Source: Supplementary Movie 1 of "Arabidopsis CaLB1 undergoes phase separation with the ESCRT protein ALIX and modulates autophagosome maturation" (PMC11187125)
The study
The authors study CaLB1, a calcium-dependent lipid-binding protein found as an interactor of the ESCRT-associated protein ALIX, and ask whether it has a role in autophagy, the delivery of cell material to the vacuole for degradation, under salt stress.

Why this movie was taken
It belongs to the live imaging of CaLB1 relative to autophagosomes. 5-day-old Arabidopsis seedlings carry CaLB1-GFP under its own promoter (shown green) and mRFP-ATG8a under the UBQ10 promoter (shown magenta), which marks autophagic membranes. They were kept in 150 mM NaCl, a treatment that induces autophagy, for 2 hours before imaging. Single merged confocal view of a small cropped region, 35 frames, 1.7 s apart according to the legend (about 1 min in total; the methods say 2 s). The colours are inferred from the markers. The movie legend does not name the tissue; the paper's related confocal images are of root epidermal cells. No clock or scale bar is visible in the frames seen.

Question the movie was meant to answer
Where is CaLB1 relative to ATG8a-marked structures, and does that relationship change over time?

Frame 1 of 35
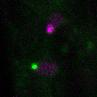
This salt-stressed seedling cell, probably in the root epidermis, should be running autophagy to send cytoplasmic material to the vacuole. In that pathway, ATG8 is attached to the lipid phosphatidylethanolamine and inserted into a growing phagophore, a cup of membrane that extends around its cargo, closes into an autophagosome and fuses with the vacuole. mRFP-ATG8a therefore marks stages from open cup to closed vesicle, though a punctum alone does not reveal which. CaLB1 binds lipids in a calcium-dependent way. Salt is known to raise cytosolic calcium in Arabidopsis, but that rise lasts only minutes (PMC6206402), so whether calcium still drives CaLB1 onto membranes after 2 hours is a guess. Its partner ALIX links it to ESCRT, which works at endosomes and also helps close phagophores, in Arabidopsis through the ESCRT component FREE1 (PMC10063618).

At this moment the two proteins are mostly on separate structures. ATG8a is concentrated in one compact punctum with a weaker extension, probably an autophagic membrane, and CaLB1 is not visibly enriched there. CaLB1 is concentrated in a distant punctum, above a faint diffuse pool, and lies beside a broader, dim ATG8a-labelled body. That body could be a weakly labelled or out-of-focus compartment, and closeness at this resolution does not prove contact. The following frames can test whether CaLB1 stays apart, touches or joins ATG8a membranes.

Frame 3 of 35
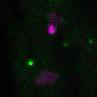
The bright CaLB1 structure and the dim ATG8a-labelled body part ways within about 3 s, so their closeness at the start was probably a passing encounter, not a stable attachment. Both first shift the same way, then CaLB1 reverses while the ATG8a body continues, opening a clear gap. The compact ATG8a punctum hardly moves, so drift of the whole seedling does not explain this. Plant organelles are known to travel on actin and in streaming cytoplasm, and either could produce such independent, reversing paths.

Two fainter CaLB1 puncta become more distinct, probably as small carriers come into focus, since this is very fast for new recruitment. The weaker extension of the compact ATG8a structure changes outline beside a steady punctum, which could be a flexible membrane or a neighbouring one turning in the focal plane. It still lacks clear CaLB1 enrichment. The pale edge on the bright CaLB1 punctum is too weak to establish ATG8a there.

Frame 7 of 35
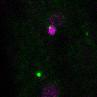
A small CaLB1-bearing compartment has reached the compact ATG8a structure, the first sign in this movie of the two proteins meeting there. One of the faint CaLB1 puncta approaches over about 3 s, comes up against the ATG8a structure, and then a spot carrying both signals appears on its opposite edge, beside the base of the weaker extension. The spot is still there one frame later. Its path suggests that a preformed carrier delivered CaLB1, rather than gradual recruitment from the cytosol, although a second punctum entering focus could look the same.

The carrier may be tethering to the autophagic membrane or just passing over it; two frames cannot separate these, and overlap at this resolution does not show fusion. The bright CaLB1 compartment stays separate: it barely moves, then jumps toward the receding dim ATG8a body without joining it. CaLB1 compartments therefore behave individually, probably riding actin or local streaming.

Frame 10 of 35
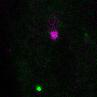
The small CaLB1 compartment stays at the edge of the compact ATG8a structure for several seconds, then is no longer distinct there. In the two frames after the last note, the mixed spot keeps to the same flank while the ATG8a structure begins to move away from its weaker extension. Moving together over about 3 s favours brief tethering over simple passing, though a shared stream of cytoplasm could carry both. By the current frame that flank shows only ATG8a. The carrier may have detached, left the focal plane or rotated out of view; a faint pale patch on the opposite side is too weak to count as its new position. Another faint CaLB1 punctum stays near the extension without clear overlap.

The bright CaLB1 compartment makes one fast jump, then almost stops, a stop-and-go pattern typical of plant organelles on actin. It draws alongside the dim ATG8a body, which leaves the field without the two joining.

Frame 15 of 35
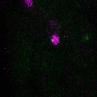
CaLB1 is back at the edge of the compact ATG8a structure and stays there, so its loss in the last note was probably a brief change of focus or signal, not detachment. A spot carrying both signals returns within one frame, apparently on its earlier flank. It remains through the current frame, weaker midway, while the ATG8a structure creeps along with its dim extension following close behind. Some 7 s of shared movement strengthens the case for tethering, although a second carrier arriving at the same place is possible.

The spot starts protruding beside the extension's base and ends lower on the flank, more within the ATG8a outline. The autophagic membrane may be turning, or the carrier sliding along it. CaLB1 stays in one patch, which suits a docked carrier or local membrane domain better than coating of the whole autophagosome; fusion is not shown.

The bright CaLB1 compartment leaves the field without joining ATG8a, and another ATG8a body arrives lacking clear CaLB1, so association remains selective.

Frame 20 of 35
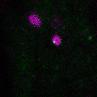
CaLB1 now holds a stable position on the compact ATG8a structure: the patch stays on the same flank, bringing its association to about 15 s. It fades midway until it is barely detectable for one frame, then in the last two frames is compact and distinct again, slightly lower on the flank. It only regains the brightness it had soon after its return, so this is more likely a docked carrier or membrane contact leaving and re-entering focus than more CaLB1 gathering. CaLB1 does not spread around the ATG8a outline, so a local site still fits better than a coat.

The dim "extension" now looks like a separate rounded body with a gap between it and the compact structure, so it is probably a neighbouring compartment, although the two could still join outside the focal plane.

The second ATG8a body travels inward, slows and turns its long axis, probably on actin or in streaming cytoplasm. It carries no clear CaLB1 patch, so ATG8a alone does not predict where CaLB1 gathers.

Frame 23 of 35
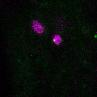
CaLB1 remains docked on the compact ATG8a structure, extending their association to roughly 20 s. The patch keeps to the same flank, but it dims and bulges slightly outward for one frame, then is compact and bright again in the next two. A second fade and recovery within seconds again argues against steady CaLB1 gathering or loss; a small carrier or membrane contact rocking through the focal plane is more likely. CaLB1 still does not spread around the ATG8a outline.

The compact structure barely moves while the second ATG8a body travels toward it, closing nearly a quarter of the distance between their centres. This body probably follows its own actin track or a local stream, whereas the compact structure may be held in place. The approaching body still carries no distinct CaLB1 patch, and a clear gap remains.

Farther away, a separate CaLB1 punctum brightens as it moves outward, probably coming into focus. Some CaLB1 compartments thus remain away from the two main ATG8a bodies even as one stays docked.

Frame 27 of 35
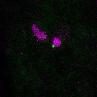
The CaLB1 compartment is shifting around the rim of the compact ATG8a structure and now sits mostly outside it, still touching. Over about 7 s it moves from the flank to the lower edge, stepping outward as the ATG8a structure drifts slowly the same way. As it clears the outline it loses about half of its ATG8a signal, so the earlier mixed spot was probably partly two objects overlapping in the light path. This favours a separate docked carrier over a CaLB1 domain within the autophagic membrane. Contact has now lasted about 27 s.

The dim ATG8a body beside the compact structure comes close again and swings round it in the opposite sense, ending on the side away from CaLB1. The group is therefore not simply turning as one unit in the image plane; the carrier may be rolling along the surface or starting to detach. A visible gap would support detachment.

The second ATG8a body becomes longer and slightly narrower as its leading end advances and its rear lags. It may be a flexible compartment pulled along actin or by streaming, or two overlapping bodies separating. It nears the compact structure without touching it and still has no distinct CaLB1 patch.

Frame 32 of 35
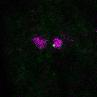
The CaLB1 compartment does not detach: it stays docked on the compact ATG8a structure, bringing their association to about 36 s. It dims for three frames, at first still on the rim and then closer in, and returns compact and bright at the lower flank, with no visible gap. This weakens the idea that it was starting to detach and fits a tethered carrier rocking or turning with its partner. Turning is supported here, because CaLB1 and the dim ATG8a body on the other side both swing round the compact structure in the same sense, by roughly 25 degrees. The CaLB1 spot shows somewhat more ATG8a signal again, as expected from blur when it sits nearer its partner, so this does not show that the carrier holds ATG8a itself.

The second ATG8a body swings more upright, then its rear catches up and it shortens into a rounded shape. Two separating bodies now seem less likely than one flexible compartment relaxing or tilting through focus. Its approach has stalled short of contact, still without a distinct CaLB1 patch.

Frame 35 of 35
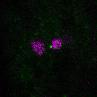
The CaLB1 compartment ends the movie still attached to the compact ATG8a structure but at its outermost position, extending their continuous association to about 41 s. Over the last 5 s it steps outward while the ATG8a structure hardly moves, yet no clear gap opens. As it clears the outline its ATG8a signal falls further than before, especially on its outer side, to about the level seen at isolated small CaLB1 puncta. This strengthens the case for a separate CaLB1 carrier docked against the autophagic membrane. It may be swinging on a tether or starting to leave. The dim ATG8a body keeps its place on the opposite side.

The second ATG8a body lengthens, draws back slightly, then broadens as it shifts downward, so its approach ends without contact or a distinct CaLB1 patch.

CaLB1 thus makes a lasting but selective, local association with one ATG8a structure, without coating it. A tethered carrier could exchange lipids or supply ESCRT-linked factors, but neither transfer, fusion nor closure is shown here.

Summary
Under salt stress, cells enclose cytoplasmic material in ATG8-marked membranes and send it to the vacuole. CaLB1, a calcium-dependent lipid-binding protein, could act where those membranes contact other compartments. At the start, CaLB1 and ATG8a are mostly on separate structures. The brightest CaLB1 compartment parts from a dim ATG8a body within about 3 s, moves in stops and jumps, and leaves by about 24 s without joining ATG8a. By about 10 s a small CaLB1 spot sits on the flank of the compact ATG8a structure. It is lost from view for one frame near 15 s, returns in the next and then stays for about 41 s. It fades and recovers several times, nearly vanishing near 29 s, and shifts toward the lower flank, but never spreads around the outline. It lies partly outside by 44 s and at its outermost position at 58 s, with no clear gap. A dim ATG8a body stays beside the compact one throughout and swings round to the side opposite CaLB1. A further ATG8a body approaches, changes shape and stalls, without a distinct CaLB1 patch. Actin or streaming probably drives these movements.

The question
The movie answers partly. CaLB1 and ATG8a are largely separate in frame 1. A small CaLB1 spot is at the edge of one ATG8a structure in frame 7, within its outline in frame 20, and against its outer edge in frames 27 and 35. The relationship therefore changes from separation to lasting, local association, while the overlap itself varies. The association is selective: the brightest CaLB1 compartment and the second ATG8a body remain unpaired. A docked carrier fits best, because the spot's ATG8a signal falls as it moves out, but one focal plane cannot exclude overlap in depth or a CaLB1 domain on the membrane. Fusion, closure and any function in autophagy are not shown.

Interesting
1. The CaLB1 spot shifts from the upper to the lower flank of its ATG8a partner while staying close, by roughly 50 degrees overall. The dim ATG8a neighbour swings about 75 degrees in the opposite sense, so the group does not simply turn as one unit in the image plane, although both swing the same way for a few seconds. A carrier sliding along the membrane, or a neighbour moving on its own, could explain this. I am fairly sure of the shifts, but not of their cause. Fast volumetric imaging with an ESCRT or endosome marker could distinguish these and identify the carrier.

2. The compact ATG8a structure looks about a fifth broader and rounder in the last 7 s than when CaLB1 returned to it, with a slightly lower peak signal. This could mean membrane growth, but turning or defocus is equally plausible, so my confidence is low. Volume measurements over longer periods, in wild type and *calb1* mutants, would test it.

3. Two ATG8a bodies, close together by the end, differ in CaLB1: only one has a docked spot. They may differ in stage or lipid content. I am moderately sure of the difference, since a spot could be out of focus. Stage markers, lipid sensors and calcium manipulation across many structures could test what determines docking.

